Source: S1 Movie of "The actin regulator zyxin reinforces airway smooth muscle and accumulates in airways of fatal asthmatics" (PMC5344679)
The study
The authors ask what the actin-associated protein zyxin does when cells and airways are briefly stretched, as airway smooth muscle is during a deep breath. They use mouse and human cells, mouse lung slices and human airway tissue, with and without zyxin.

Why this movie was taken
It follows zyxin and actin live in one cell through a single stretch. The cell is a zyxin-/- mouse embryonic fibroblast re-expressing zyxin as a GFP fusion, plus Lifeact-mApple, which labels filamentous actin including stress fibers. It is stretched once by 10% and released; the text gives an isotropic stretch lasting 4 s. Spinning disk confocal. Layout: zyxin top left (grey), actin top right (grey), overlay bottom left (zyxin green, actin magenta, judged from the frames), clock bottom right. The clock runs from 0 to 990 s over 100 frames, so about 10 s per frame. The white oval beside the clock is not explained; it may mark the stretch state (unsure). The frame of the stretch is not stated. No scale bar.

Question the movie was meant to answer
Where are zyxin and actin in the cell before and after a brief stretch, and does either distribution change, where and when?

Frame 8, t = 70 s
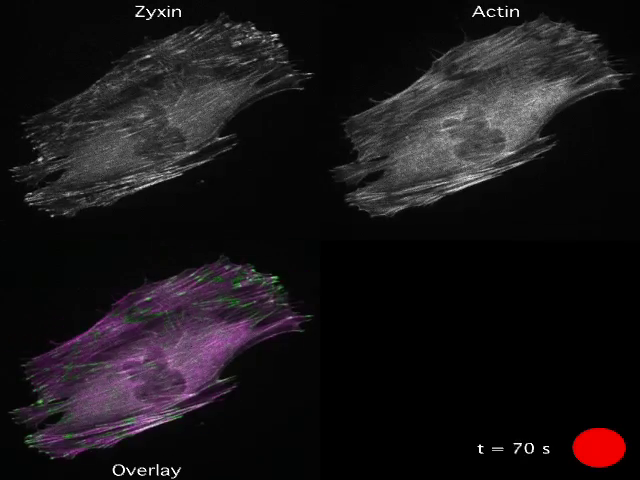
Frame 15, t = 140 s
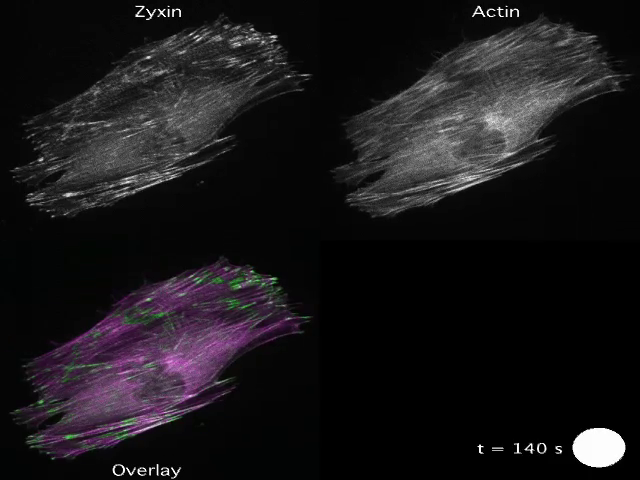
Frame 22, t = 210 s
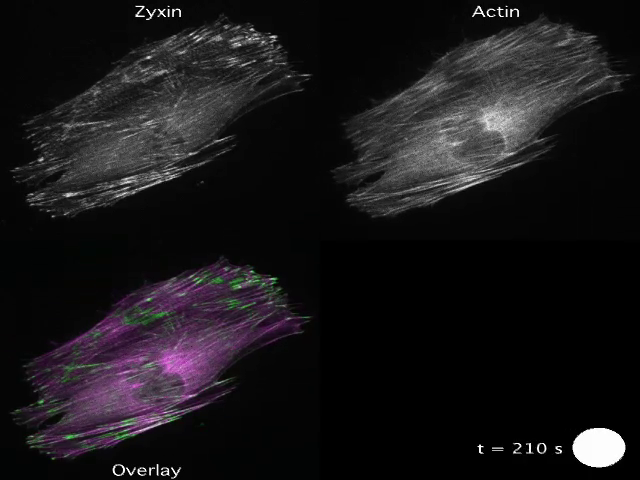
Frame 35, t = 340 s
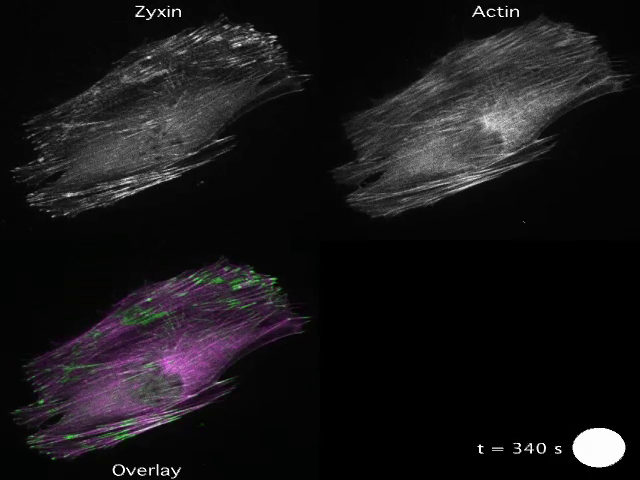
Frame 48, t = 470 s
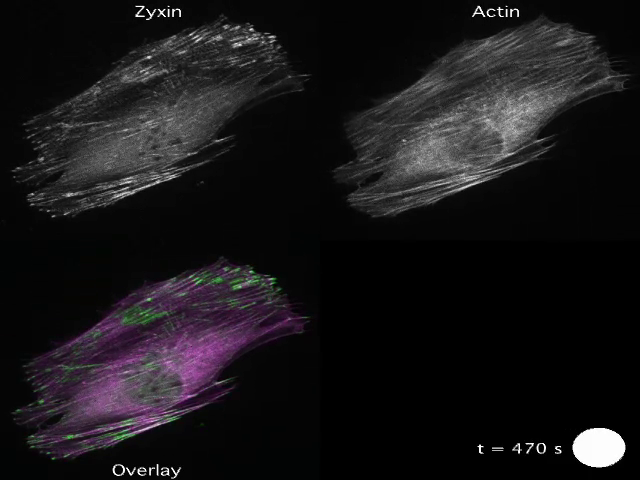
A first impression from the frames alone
Delayed, one-sided juxtanuclear actin build-up without zyxin, lasting about six minutes. Frames: Lifeact gathers in a compact patch from about frame 13, is bright in frames 15-32 and disperses by about frame 48, while neighbouring cytoplasm dims and then refills. Zyxin does not concentrate there. It starts about a minute after the stretch, when most zyxin recruitment to fibers is over. Known: calcium/INF2 actin forms perinuclear rings within about a minute. Inference: the delay, long life and one-sided shape fit better with centrosome- or Golgi-associated assembly, or with contraction of a network that lost its counter-tension when fibers broke.

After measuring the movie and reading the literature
Brief actin patch beside nucleus after stretch
In the one cell filmed, about a minute after a brief stretch, a patch of actin grew outward from a small area beside the nucleus, stayed for three to four minutes while actin in the neighbouring cytoplasm thinned, and then dispersed without zyxin following it; whether the stretch caused it was not tested.

This rests on one event in one cell, with 50 s of baseline and no unstretched control. Whether the stretch caused it, and which organelle or nucleator is involved, could not be tested.

The stretch falls at black frame 7. From frame 13, 50-60 s later, Lifeact brightens at a small area in a notch on the upper-right side of the nucleus. The region peaks near frame 28, about 70% above its pre-stretch raw value, stays above half height for about 200 s, and by frame 48 is back to its frame-13 level. A blind search of frames 18-89 in both channels returned this patch and nothing else; 360 random windows elsewhere never exceeded a 1.17-fold transient.

It is not an imaging artefact. Nothing saturates. In patch pixels outside the nucleus zyxin stays flat while actin rises by half, which argues against thickening or refocusing, though zyxin is not a true volume marker. 'Without zyxin' can only mean without zyxin enrichment, since the cell re-expresses it. The first reader's zyxin timing holds; the stated side appears wrong.

The patch grows outward. Half-rise time increases with distance from the centre, r 0.70-0.82, and 0.67-0.84 when nuclear pixels are left out. The correlation weakens to about 0.3 if the centre is moved five pixels, so the origin is a small area, not a proven point. Surrounding texture moves toward it by half a pixel or less in 50 s. Both results speak against contraction of a collapsing network, but static fibers dominate the second test. Next door, cytoplasm loses about a third of its actin and partly recovers. Some gain came promptly: actin over zyxin had already risen from 1.24 to 1.40 by frame 9, so the response was not wholly delayed.

The nearest known process is the calcium/INF2 actin reset (PMC5140269). It surrounds the nucleus or fills the ER, starts within seconds and reverses in about two minutes; force-evoked rims elsewhere last 1-5 min, so the long life alone does not exclude it. What is left as new is the one-sided origin, the delay of the main rise and the local depletion. Spontaneous mitochondrial actin cycling is the strongest rival: it lasts 3-5 min per site, but steps on every 3.7 min, and only one event was found here.

The paper does not report the patch in the text and figures read. I judge it a new, lopsided case of a known kind. Stretched and unstretched cells carrying calcium, centrosome, Golgi and mitochondrial markers would decide.

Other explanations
1. Spontaneous actin cycling on mitochondria, about 20%. For: 3-5 min per site, seen in 86.8% of HeLa cells without any stretch; 50 s of baseline cannot exclude it. Against: it steps to a new area every 3.7 min, but the blind search found one event only.
2. Contraction of a network that lost counter-tension, about 10%. For: the depleted zone adjoins the patch, and traction is recovering over these minutes in airway muscle cells (Fig 2c). Against: texture moved toward the patch by 0.5 px or less in 50 s, while an imposed 3-px shift read 2.2-2.8 px; half-rise runs outward. Weakness: static fibers dominate the texture, so faint mesh flow could be missed.
3. Calcium entry through a membrane tear, or acute mitochondrial-damage actin, about 10%. Timing is compatible; no marker.
4. Thickening, focus or nuclear movement, about 5%. For: nuclear contrast changed at the stretch and nuclear zyxin/cell rose 1.17 to 1.57 by frame 30. Against: zyxin flat outside the nucleus. Zyxin is not a true volume marker.
5. Lifeact redistribution without new filaments, about 5%. No second actin probe.

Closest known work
NEAREST: PMC5140269 (opened), calcium-mediated actin reset. Same: transient, perinuclear, mechanically triggered, with actin loss elsewhere. Left as new: one-sided focal origin, a delay of about a minute, local depletion, after a single substrate stretch, in one cell.
PMC12868199 (opened): force-evoked rims last 1-5 min, citing Shao 2015, which I could not open (the id was my guess). 
PMC5056443 (opened): mitochondrial actin cycling; same lifetime, spontaneous and repeated. 
PMC12850466 (opened): cyclic stretch of dermal fibroblasts raises perinuclear actin, peak 7 min, calcium dependent; cyclic stretch, no focal patch in passages read. 
PMC2917357 (opened): one 10% stretch lowers F-actin, recovery in 5 min; no patch in passages read. 
PMC3749209 (opened): zyxin and paxillin at strain sites; no patch in passages read. 
PMC6893363 and PMC6545563 (abstracts only): actin organised or nucleated at centrosomes; no stretch.

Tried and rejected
Focus or thickness by zyxin outside the nucleus; saturation, drift, display jumps; inflow, with a 3-px control (a first version failed on an argument); full perinuclear rim by 12 sectors; recurrence elsewhere by blind search. Gain/loss budget (+53,600 near the patch, -47,800 next door at frame 27) depends on whole-cell normalisation and is not used as proof of transfer. All ten searches used.

